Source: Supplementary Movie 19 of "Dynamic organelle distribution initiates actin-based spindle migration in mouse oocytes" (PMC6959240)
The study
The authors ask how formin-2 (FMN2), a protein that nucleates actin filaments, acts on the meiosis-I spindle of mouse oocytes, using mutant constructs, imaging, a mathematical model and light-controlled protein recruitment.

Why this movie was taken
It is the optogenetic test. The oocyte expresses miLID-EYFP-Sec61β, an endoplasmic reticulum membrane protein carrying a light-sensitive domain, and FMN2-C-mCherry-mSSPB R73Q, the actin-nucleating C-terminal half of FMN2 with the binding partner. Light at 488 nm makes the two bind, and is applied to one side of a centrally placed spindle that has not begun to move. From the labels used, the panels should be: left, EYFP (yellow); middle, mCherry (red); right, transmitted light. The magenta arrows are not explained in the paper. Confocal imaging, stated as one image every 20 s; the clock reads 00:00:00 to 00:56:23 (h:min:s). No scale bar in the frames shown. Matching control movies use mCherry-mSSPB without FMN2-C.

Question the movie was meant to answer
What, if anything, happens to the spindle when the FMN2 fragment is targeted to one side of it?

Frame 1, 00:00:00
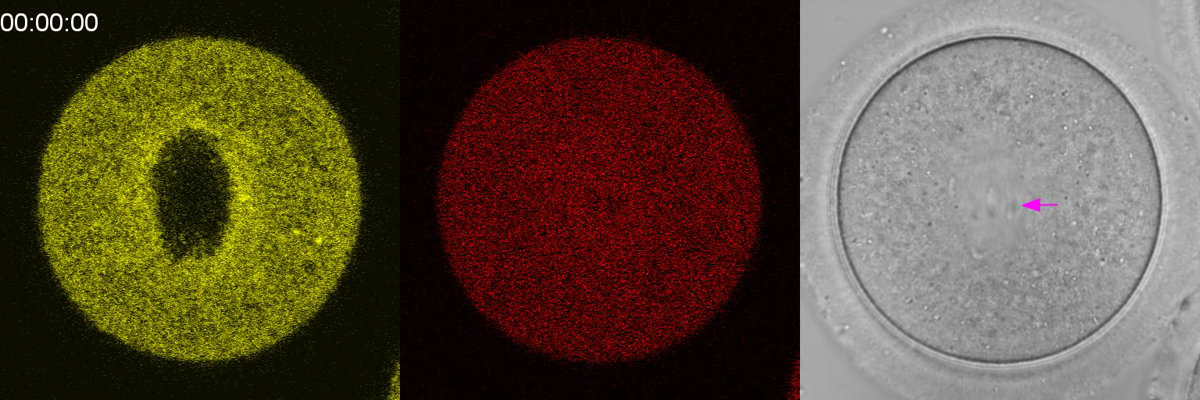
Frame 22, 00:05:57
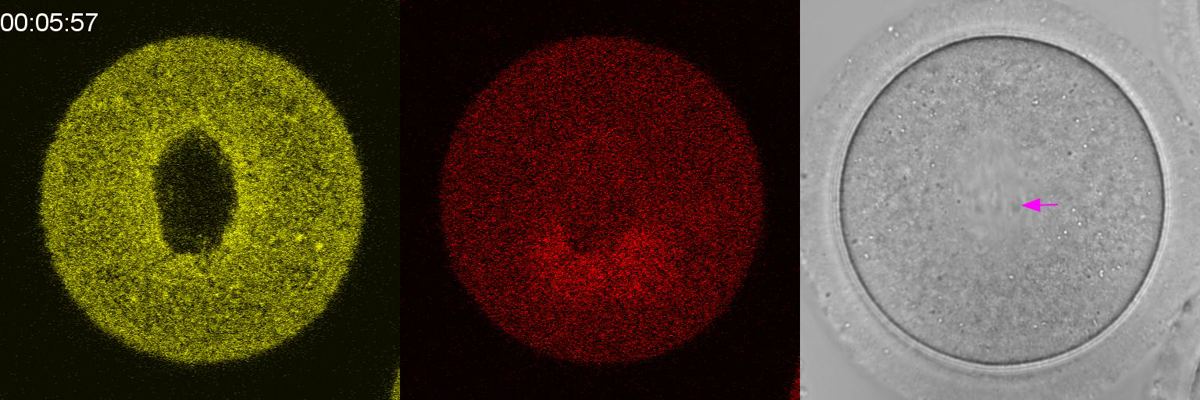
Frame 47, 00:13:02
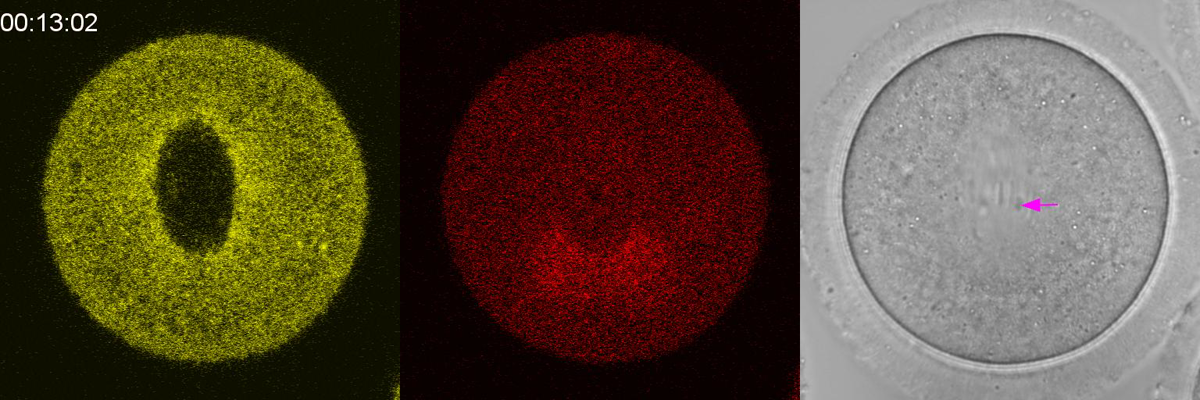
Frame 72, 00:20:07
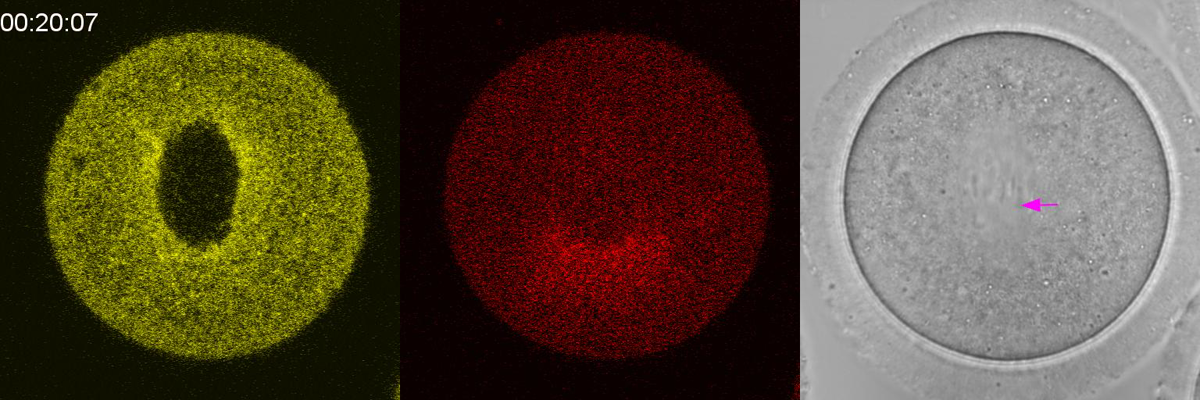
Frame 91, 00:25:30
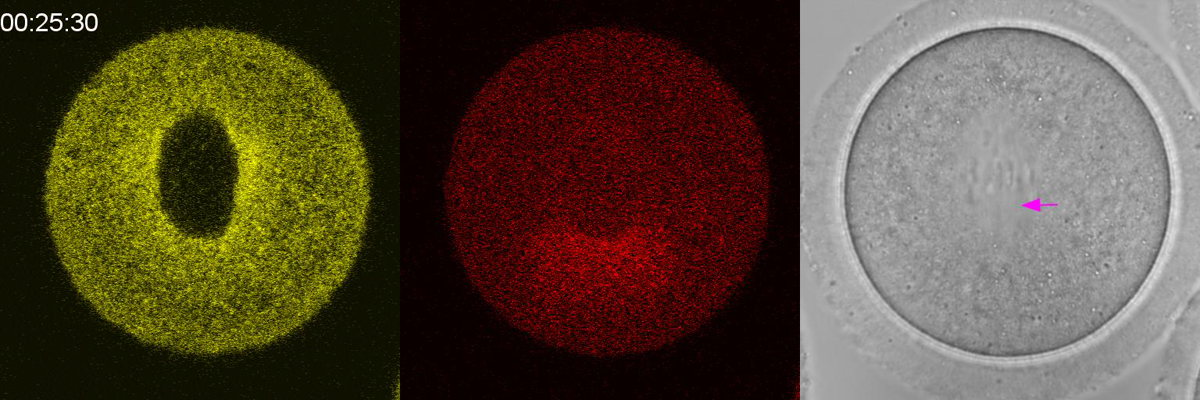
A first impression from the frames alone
The spindle creeps away from the side where FMN2-C is tethered. Frames: FMN2-C appears around one pole at about 2:50 and stays there. After drift correction, the trailing pole and the chromosome row both end farther from that side, and the ER-free zone's midpoint goes from about 1% to 6-7% of the cell diameter off-centre. Known: cytoplasmic actin made through FMN2 is needed for spindle positioning. Inference: the direction favours a push from the nucleator-rich side over a pull toward it. Spontaneous migration in a direction set before the light is not excluded, because the spindle was already about 1% off-centre that way.

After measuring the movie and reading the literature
Spindle moves away from light-recruited actin nucleator
When light gathers an actin-making protein fragment at one end of the dividing spindle of a mouse egg, the spindle slowly moves the other way; this is real, and it is exactly the result the authors made the movie to show.

The untested part first: actin is not labelled in this experiment, I found no nucleation-dead FMN2-C control, and the lit side was not randomised. The movies show direction, not the force behind it.

In mouse oocytes the first meiotic spindle forms near the centre and moves outward with the help of formin-2, an actin nucleator. Movie 19 tethers the nucleating half of formin-2 beside one pole by light. Red signal rises there from frame 11 and stays. The whole oocyte drifts about 9-12 px in the direction of spindle movement, so raw movement overstates the effect. After correction, the midpoint of the ER-free zone goes from about 1% to 6.4-6.6% of the diameter off-centre, away from the nucleator, by two segmentations. The chromosome row moves 33 px, from +12 to -21. The zone also shrinks, mainly from its trailing end, and its leading edge advances little, so its midpoint is not a clean measure of rigid movement. Some movement preceded recruitment, within a jitter seen in all four oocytes. One cell therefore cannot establish cause.

The other movies help. Movie 22 repeats the effect: 2 of 2 FMN2-C oocytes move away from the lit pole. Moving the light reverses it; fits place the turn at 75-84 min against a switch at 83 min, although one fit's range, 69-80 min, ends just before the switch. Of two controls without FMN2-C, one moves toward the light and one moves away after about 80 min. A preset direction fits the whole set poorly, but control movies alone would not have settled it.

The paper already reports all of this. Fig. 5c is this oocyte. The text gives 21 of 23 FMN2-C oocytes led by the opposite pole, two not migrating, controls about equally split, and reversal in 5 of 7 switched oocytes. On those counts the directional bias is strong (Fisher p=0.0001 among migrating cells, 0.002 if the two non-migrating count against). The Discussion draws the first reader's push-not-pull inference. That inference is reasonable but exceeds what these movies show, so I grade it partly supported: the direction of bias is supported, the push is inferred.

What I add is small: roughly a quarter of the apparent chromosome travel is whole-cell drift, which the paper does not mention correcting in the passages read. Chromosomes shift within the ER-free zone in 2 of 3 oocytes but not in Movie 20, and tilt or focus could explain it. The finding is real and ordinary: it is the movie's stated result.

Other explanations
1. Spontaneous migration in a direction set before light. For: initial 1% lean the same way and motion in frames 1-10; control Movie 21 moves away unaided. Against: Movie 22 reversal (1 of 1 opened; 5 of 7 in the paper) and 21/21. About 15% for this one cell, under 3% for the set.
2. Drift of the whole cell. About 9-12 px of the raw movement, but the shift survives correction. Under 2% as sole cause.
3. Shrinkage, tilt or focus change of the ER-free zone. For: area loss, nearly static leading edge; also seen in control Movie 21. Against: chromosomes move further than the zone. About 5% as main cause, but it does affect the size.
4. Light itself repels the spindle. Against: 1 of 2 controls moves toward light, and the paper's controls split about equally. About 3%.
5. Spindle re-centring. For: Movie 22's first movement begins as re-centring, since it starts off-centre toward the lit side, and so does its return. Against: both overshoot the centre, and Movie 19 moves off-centre. About 4%.
6. FMN2-C acts without nucleating actin (crowding on ER, altered mitochondria). Not tested; the mCherry-alone control does not exclude it. About 15%.

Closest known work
PMC6959240 (opened): the source paper, with the same cell, result and push inference. Left as new: only drift-corrected numbers and separate tracks of the zone edges and chromosomes.
PMC6168559 (opened in part), the nearest other paper opened: formin-mediated cytoplasmic actin propels the spindle after anaphase onset, quantified beside the posterior pole. Same idea of propulsion; later stage, no optogenetics. It cites Yi 2013 ('Sequential actin-based pushing forces...'), which my title search did not return and I have not read.
PMC3128265 (abstract only): Spire and Formin-2 in asymmetric spindle positioning; no local recruitment.
PMC3934834 (abstract only): Spire and Formin-2 biochemistry; no steering of the spindle.

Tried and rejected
Red-channel chromosome track in Movie 19 (locked onto the edge of the recruited zone). First segmentation of Movie 22 (took most of the cell), replaced by edge kymographs and chromosome tracks. Onset timing in Movie 19, not testable with 10 pre-light frames. The 8-min oscillation as biology: set aside because the cell outline shares it in all four oocytes. Absolute speed in µm: not claimed, as the movie frames have no scale bar.

